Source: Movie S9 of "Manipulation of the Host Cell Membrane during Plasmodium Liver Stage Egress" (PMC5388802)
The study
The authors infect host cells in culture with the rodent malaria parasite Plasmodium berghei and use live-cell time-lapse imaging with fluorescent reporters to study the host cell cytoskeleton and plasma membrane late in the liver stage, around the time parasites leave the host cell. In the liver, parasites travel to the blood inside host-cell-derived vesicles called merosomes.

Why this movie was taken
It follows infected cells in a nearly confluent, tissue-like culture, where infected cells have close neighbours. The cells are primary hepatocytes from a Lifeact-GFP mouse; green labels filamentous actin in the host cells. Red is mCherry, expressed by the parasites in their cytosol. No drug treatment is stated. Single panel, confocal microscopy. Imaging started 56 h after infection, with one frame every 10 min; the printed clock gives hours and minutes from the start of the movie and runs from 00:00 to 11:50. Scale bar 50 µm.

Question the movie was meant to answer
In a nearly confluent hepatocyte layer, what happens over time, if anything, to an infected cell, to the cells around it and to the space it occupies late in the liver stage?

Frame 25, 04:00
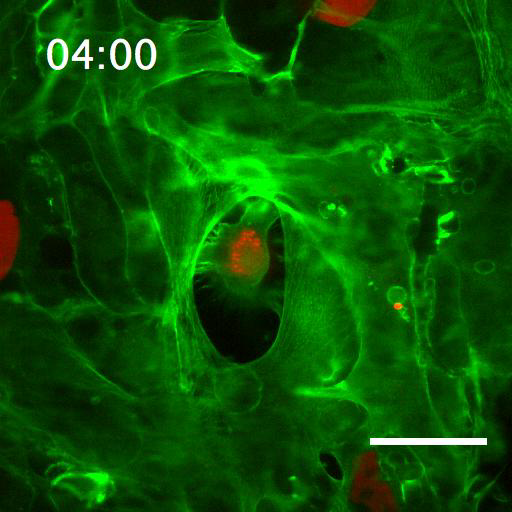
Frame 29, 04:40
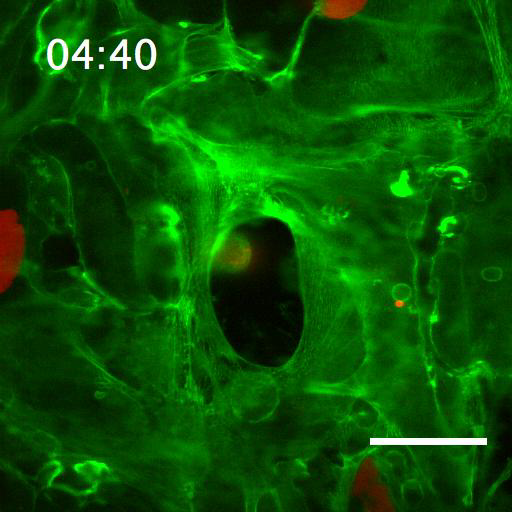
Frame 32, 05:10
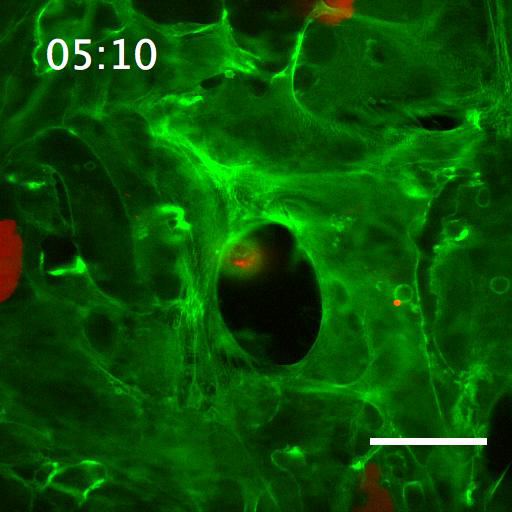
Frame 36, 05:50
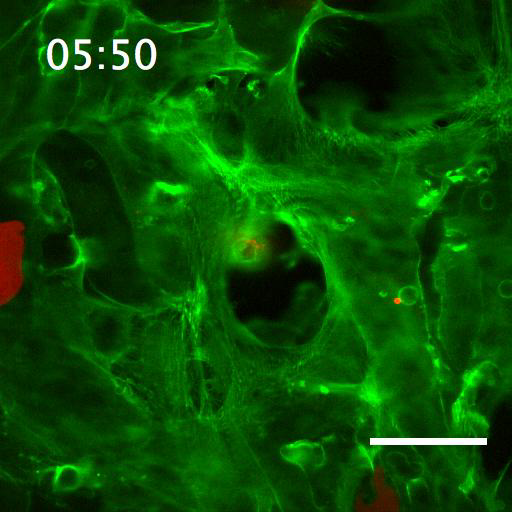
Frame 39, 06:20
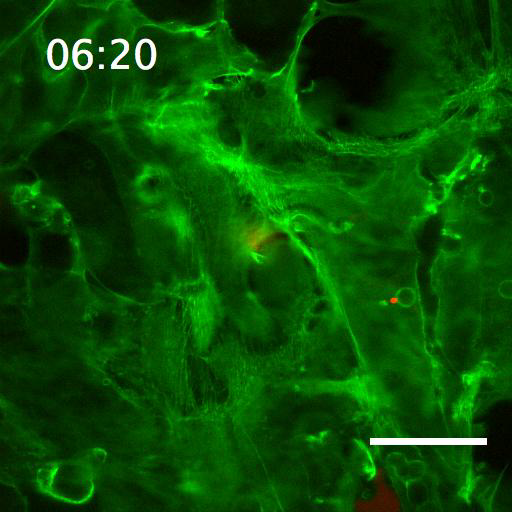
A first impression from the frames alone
Parasite-bearing remnant stays in the layer for almost eight hours and may be overgrown or engulfed. Seen: after collapse a small mCherry-positive body stays next to neighbours. Its puncta remain clustered from about 06:40 to 09:40, overlap increasingly with Lifeact, and end as a haze. Known: parasites are expected to leave in detached cells or merosomes. Inference: in a crowded layer some parasites may be retained, passed over, or taken up by uninfected hepatocytes, which would be a failed exit. One plane cannot tell a body inside a neighbour from one above it.

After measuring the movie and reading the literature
Detached parasite cell lingers on closed layer
In one movie, a malaria-infected liver cell that had let go of its neighbours stayed in place of leaving for almost eight hours after they closed the hole, and drifted sideways relative to them, which fits a loose cell lying on the layer better than one swallowed by it, although its height was never imaged.

The test that would decide this, the height of the parasite body relative to its neighbours, cannot be run: there is one plane, all hepatocytes share one label, and no marker shows whether parasites live. What follows rests on position, sharpness and movement.

In this crowded culture of mouse hepatocytes the central infected cell lets go between 03:50 and 04:00, and in-plane red falls from about 747,000 to 79,000 units in two frames. A rounded, actin-positive disc remains beside an open hole. The first reader said it stays, and it does: it is tracked to the last frame. A second cell at the left edge also lingers, for about 4.8 hours. That makes two of two cells whose fate can be followed, and only one for almost eight hours. In four other movies detached cells also linger, for about 2 to 7 hours; one of the four finally leaves the plane.

From 06:40 the body resolves into red dots clearly above control counts, then blurs while the layer stays sharp. The claimed growing overlap with actin is mostly the hole filling in: green rises in and around the body, with no lasting rise in their ratio, although it does rise for a time between frames 41 and 51.

The central body also shifts sideways, about 26 to 29 micrometres relative to nearby actin over the last three hours. A synthetic shift was recovered well, but a real spot carried by the layer gave errors up to about 7 micrometres per interval. The left body's net mismatch is close to control error, so independent movement is clear in one of two bodies.

I favour a detached cell lying loosely on, and for hours pressed against, the closed layer, at about 0.65. Dots sharp in the same plane as actin filaments count against it and keep wedging or partial covering possible. No actin cup was seen to form and stay, so uptake is unlikely but not excluded. Whether the body is the whole cell is also unmeasured.

The source paper uses this movie to show gap closure and, in the passages read, does not follow the cell afterwards. Its own shear experiment in HeLa cells suggests why a detached cell would stay intact in still medium, but that cause is untested here. The nearest paper opened reports ageing detached cells and parasite material left in the liver. What is left as new is a description in one movie. 'Failed exit' is not shown.

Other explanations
1) Wedged between or partly covered by neighbours (about 0.18). For: puncta in focus with filaments; filaments cross and converge near the body in frames 57-65; Lifeact ratio rises in frames 41-51; left body partly co-moves. Against: central body's relative travel. 
2) Engulfed by an uninfected hepatocyte (about 0.1). For: hepatocytes can take up dying cells; left body's x movement matches its surroundings. Against: no Lifeact cup or closed rim is seen to form and stay; rings at frames 26 and 35-36 appear while the hole is open; no lasting Lifeact rise. Not excluded: all hepatocytes carry the same label, and a faint crawling cell could be missed by flow. 
3) Most parasites left and only residue stayed (about 0.07). For: the sharp in-plane fall in red. Against: rounding out of the plane gives a fall too; in S7 in-plane red also falls at and after detachment, 6,874 to 4,428 px area at frames 21-25, though much less steeply than in S9. Total parasite mass is unmeasured, so 'whole cell' is not shown. 
Artefacts: whole-field focus drift rejected; compression texture affects late puncta only.

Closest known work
Nearest opened: PMC3164640 (passages). Same: detached P. berghei cells keep host membrane and age in culture, with parasites mainly disintegrated by 75 hpi; it says some parasite material remains in the liver in vivo after merosome formation. Differs: HepG2 cells, no confluent layer followed, no neighbour-hepatocyte uptake in the passages. S9 ends near 68 hpi. 
PMC5388802 (opened, passages and Figs 1, 3, 6): same event; shear needed for merosomes; cell not followed after closure. 
PMC7810754 (opened, passages): MDCK neighbours seal beneath a dying cell and expel it; uninfected, apoptotic. 
PMC7247839 (opened, passages): hepatocytes can take up dying cells; review, no malaria match returned. 
PMC5790054, PMC6695441: search openings only, not opened. 
LEFT AS NEW: only a description, in one movie, of a detached cell lingering and shifting relative to a closed primary-hepatocyte layer. No paper on neighbour-hepatocyte uptake turned up in a limited search.

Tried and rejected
First flow run gave no output; repeated on a crop. Red-green correlation inside the body fluctuated between about -0.4 and 0.4 and cannot test overlap. Phase correlation in a moving window showed little motion and was replaced. Synthetic flow control passed, but a real layer-borne spot showed larger errors, so relative travel is claimed for the central cell only. Whole-field focus drift rejected. A guessed PMC id for the 2007 intravital merosome paper was an unrelated Drosophila article; the search did not find it, so it was not read.

